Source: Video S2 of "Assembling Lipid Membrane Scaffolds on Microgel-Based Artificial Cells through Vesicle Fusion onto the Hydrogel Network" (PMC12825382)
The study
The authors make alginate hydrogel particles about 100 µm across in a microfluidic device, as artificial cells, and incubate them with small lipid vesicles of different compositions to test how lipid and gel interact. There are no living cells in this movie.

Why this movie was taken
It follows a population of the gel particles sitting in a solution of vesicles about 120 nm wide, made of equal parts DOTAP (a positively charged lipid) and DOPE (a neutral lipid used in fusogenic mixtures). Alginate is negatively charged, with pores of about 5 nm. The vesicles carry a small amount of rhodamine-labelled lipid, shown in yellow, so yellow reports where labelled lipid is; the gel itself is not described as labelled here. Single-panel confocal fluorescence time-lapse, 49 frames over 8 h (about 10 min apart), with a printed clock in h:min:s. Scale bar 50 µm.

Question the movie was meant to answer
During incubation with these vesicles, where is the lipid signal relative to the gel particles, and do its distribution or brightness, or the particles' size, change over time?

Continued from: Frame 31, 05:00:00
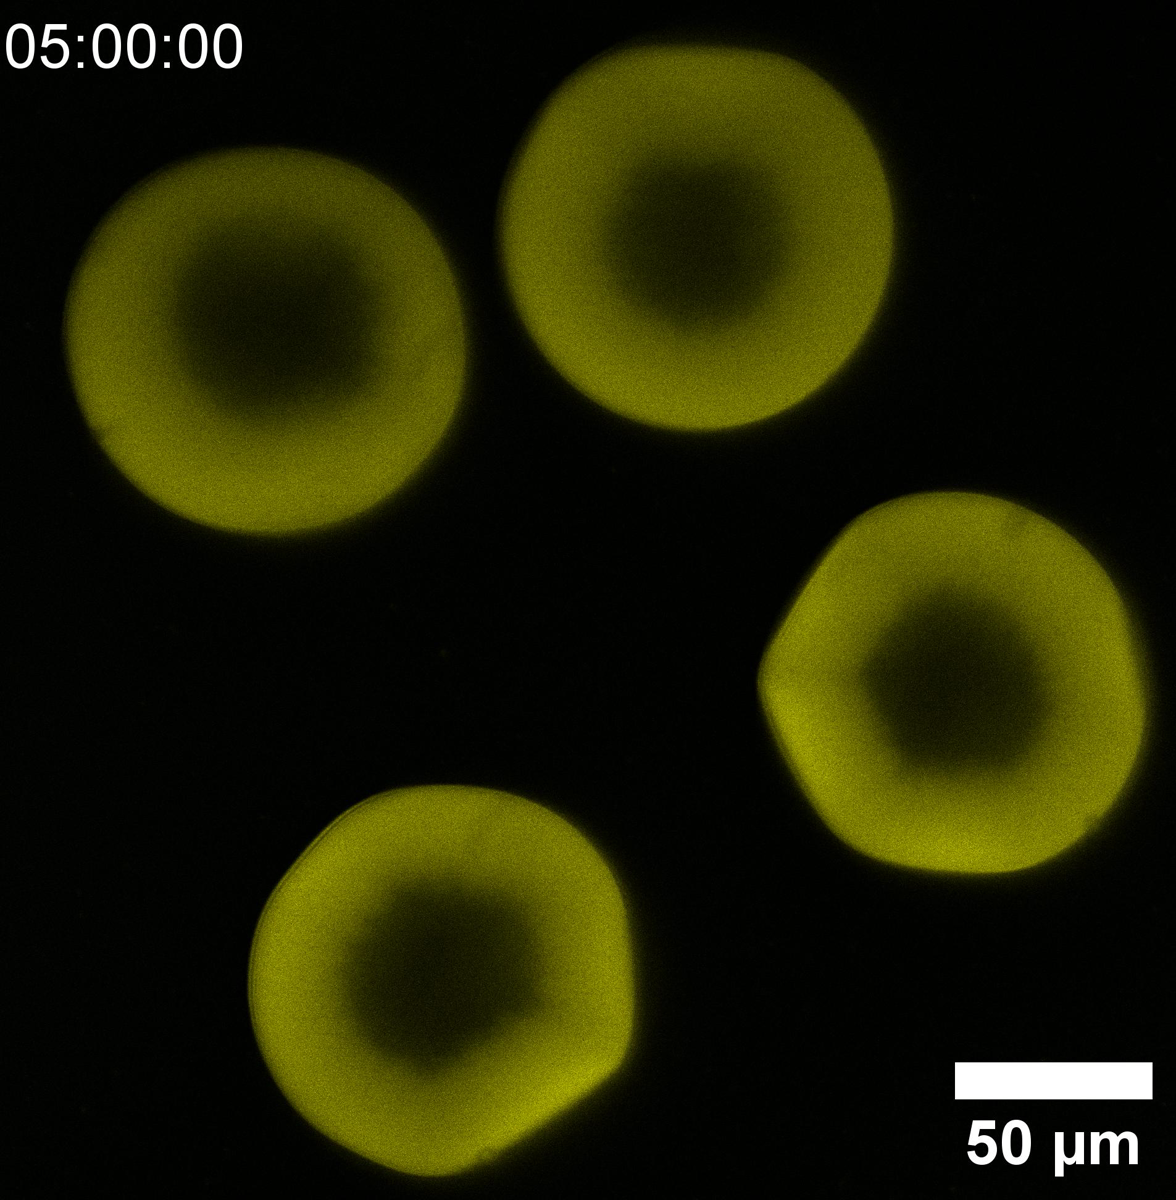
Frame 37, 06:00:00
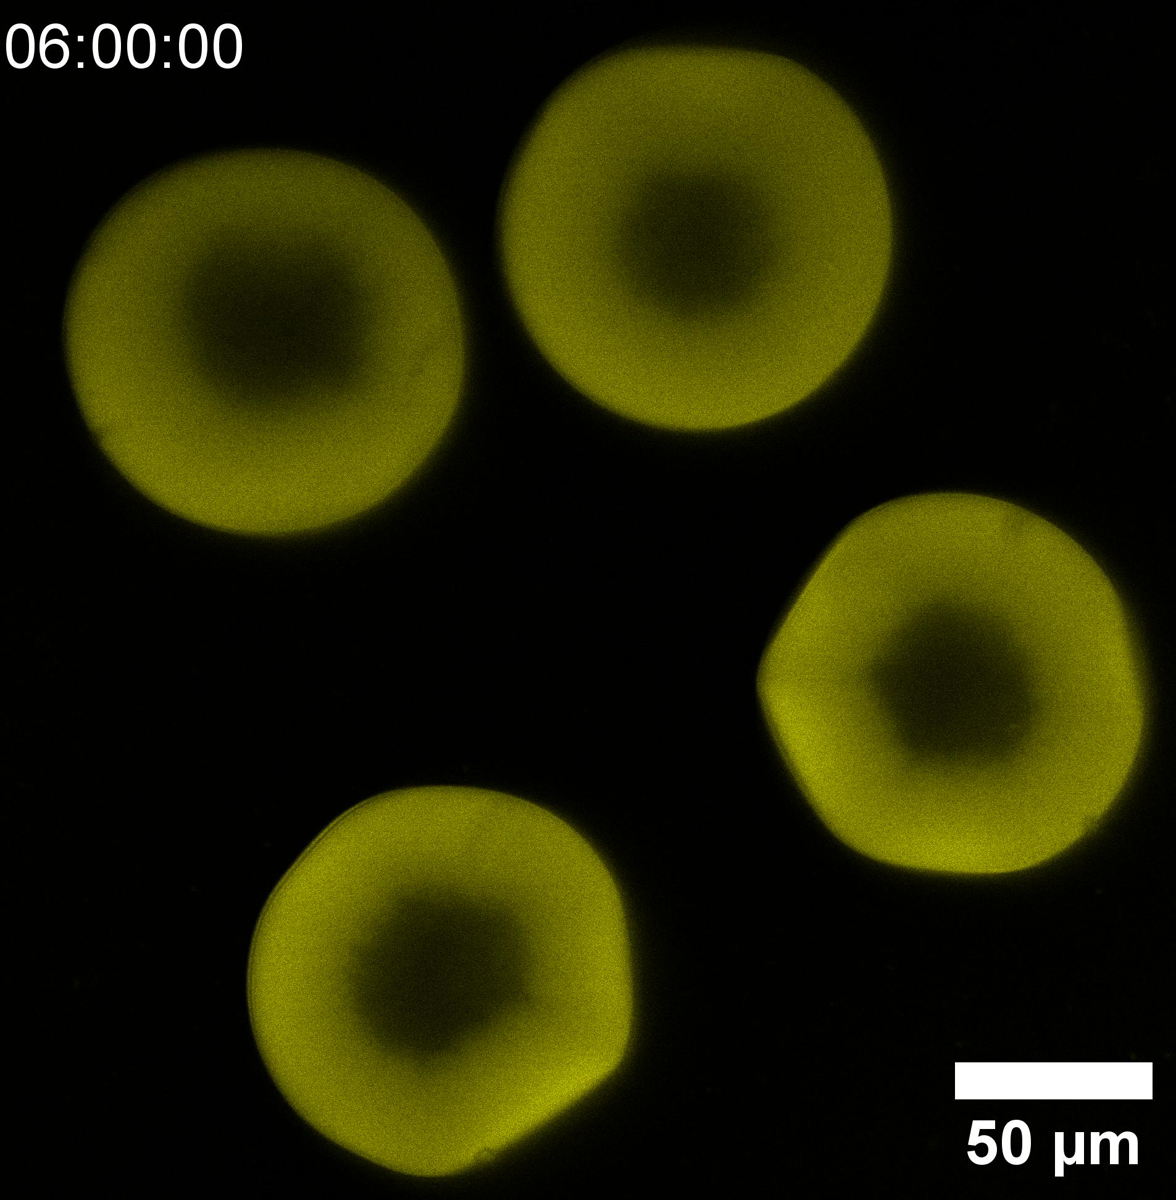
Labelled lipid keeps closing in on the unloaded centre of the alginate at almost the same slow pace. On all four particles the band deepens gradually by about another 2 µm, to roughly 25–28 µm, and the dark core shrinks to 45–52% of the particle's width. It remains distinctly darker than the band, so free alginate charges there probably still capture lipid as it arrives.

The front does not advance equally from every side. In the particle with the largest core, the core lies about 7 µm off-centre, with a thicker band on one side. Local differences in gel density or crosslinking could vary binding capacity and transport, as could unequal exposure to vesicles. Angular core edges need not mean this: several run parallel to the particle's own flattened sides, as a front of equal depth would. Core volumes that assume even loading are only rough.

The outer band brightens by about another 3%, and the solution fades slightly, so slow uptake from outside probably continues alongside inward movement. Particle widths hardly change, so the network accepts deeper lipid without measurable swelling or clear further compaction.

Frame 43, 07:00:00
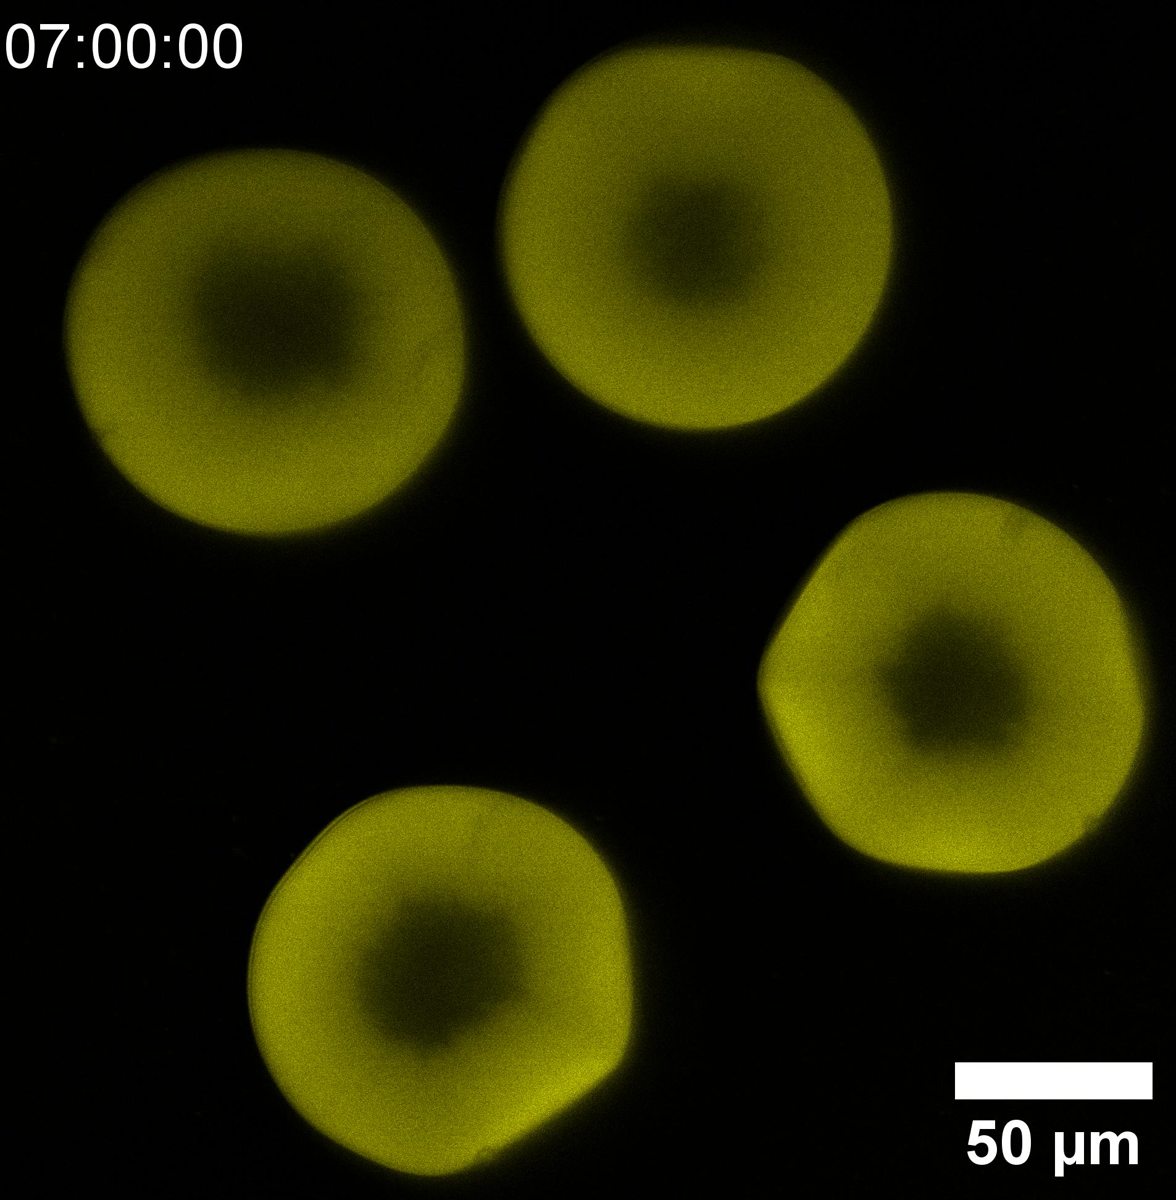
Labelled lipid keeps taking over the unloaded alginate on all four particles, gradually and a little more slowly than before. The front advances about 1–2 µm, to roughly 26–30 µm, leaving dark cores about 42–50% of the particle's width.

The cores keep their ragged or angular outlines, with notches on the same sides, and the largest core stays off-centre. Part of this is geometry: a front that starts from a flattened or pointed surface can carry that shape inward. The finer notches and the off-centre core are not explained so simply, and local differences in crosslinking or charge density, or uneven exposure, could produce them.

The smallest core has the softest edge and is the least dark, at about a third of the band's brightness. A little lipid may be reaching the centre ahead of full loading, but loaded gel above and below a small core would also add blurred light.

The outer band gains only about 2%, so uptake is tapering as the solution fades. Particle outlines are unchanged: loading continues without clear swelling, compaction or visible release into the solution.

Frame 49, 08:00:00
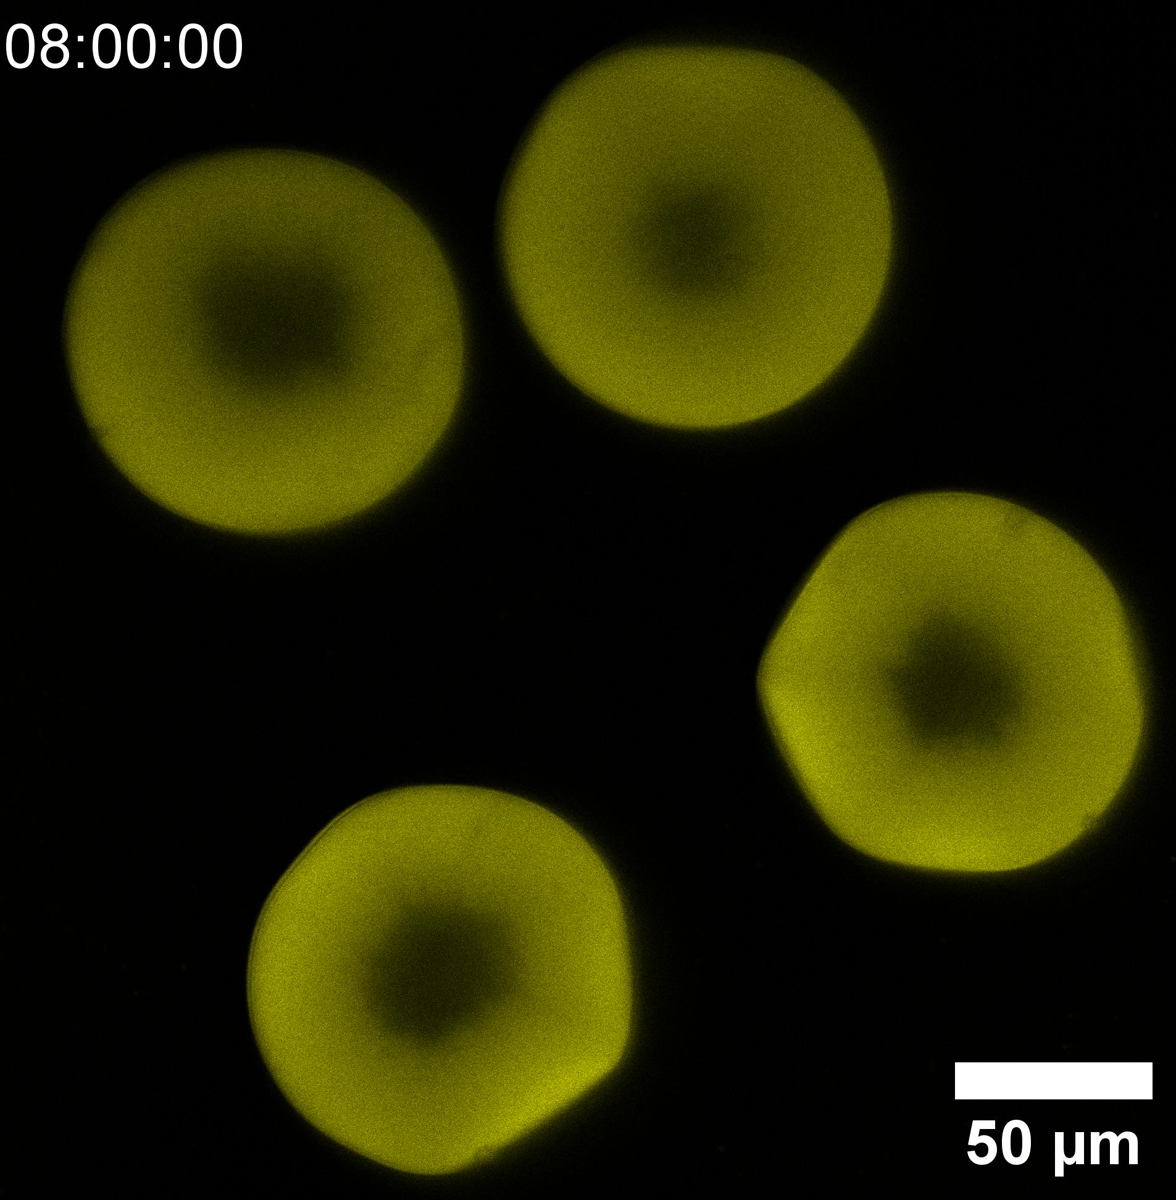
Labelled lipid is still moving into the last unloaded alginate, slowly and without a burst. On all four particles the front gains roughly 1–2 µm, to about 28–32 µm, leaving dark cores about 40–47% of the particle's width. The angular and notched edges shrink inward with their shapes largely kept. The smallest core is fading as well as narrowing, to nearly two-fifths of the band's brightness, so lipid is either reaching its centre or blurring in from nearby loaded gel.

With a steady supply at the surface, a diffusion-limited front in a sphere should speed up near the centre, where little gel remains. This one keeps slowing, and the outer band gains only about 1%. Together these favour a weakening supply, although a denser gel centre, or lipid spent on filling the outer gel over the preceding hours, could also slow the front.

Over eight hours, lipid has passed from a surface rim to most of the gel, while the solution fell to about a tenth of its starting signal and the particles narrowed slightly, mostly early on. Loading remains incomplete, and whether lipid travels as fragments, complexes or remodelled vesicles is unresolved.

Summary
Alginate is a negatively charged network that probably draws in DOTAP lipid by charge pairing and release of counterions. At 0 h, rhodamine-lipid already coated all four particles as a thin rim around dark cores. By 1 h the loaded band was about 11 µm deep (at half its brightness) and the solution had fallen to about a fifth of its signal, consistent with vesicle depletion. The band reached 14–15 µm by 2 h and 21–23 µm by 4 h, then advanced more slowly, to 28–32 µm. At 8 h, dark cores spanned about 40–47% of particle width, so most of the gel was loaded.

A moving front with a dark core suggests that free alginate charges capture lipid as it arrives, and that later lipid crosses occupied gel. Other charged gels also load oppositely charged amphiphiles as an inward-growing shell, in which surfactant redistribution is little restricted by mesh size (PMC7558656). Late slowing near the centre hints at a waning supply. Intact 120 nm vesicles should not fit 5 nm pores, so they probably break up, remodel or locally loosen the gel.

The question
The movie answers clearly for location. Lipid starts at the particle edge (0 h) and moves steadily inward on all four particles (2, 4, 6 and 8 h), without filling the centre completely. The outer gel brightens fastest in the first half hour but does not level off at 2 h: it gains roughly another quarter to a third by 8 h, ever more slowly. The solution darkens sharply by 1 h, recovers slightly by 2 h, then fades to about a tenth of its start. A companion movie of one particle with the same lipids shows the same front, nearly closed at 8 h.

It answers partly for size. Comparing 0, 2 and 8 h, all four particles narrow by about 4–6% in total, mostly in the first two hours; the companion particle narrows by about 5%. Compaction by charge neutralisation would fit, but one focal plane cannot exclude focal drift. The movie does not show lipid form, entry route or mechanism, and has no neutral-vesicle control.

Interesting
1. The front keeps advancing, and the outer gel keeps brightening, after the solution darkens. Redistribution of bound lipid alone would not raise both, so vesicles from the fading solution or beyond this plane probably still arrive; relief of dye quenching could add signal. Sure of both gains, moderately sure of the source. Test: wash vesicles away at 1 h, or bleach a patch of loaded gel and follow its recovery.

2. Cores keep angular outlines, including one pointing at a particle's sharp corner, and one core stays off-centre. A front of equal depth would copy flattened sides inward, but fine notches and the off-centre core may reflect regions of different density or charge, or uneven exposure. Moderately sure. Test: label the alginate, map its density first, and repeat with mixing.

3. Neighbouring particles look unequal, with the two angular ones brightest. The starting solution is also brighter around them, and scaling by it removes their lead, so uneven illumination or detection probably explains much of this. The smallest core, however, belongs to neither angular particle, so loading may still differ. Low confidence. Test: take z-stacks of many particles, correct for illumination, and compare lipid with alginate and calcium content.

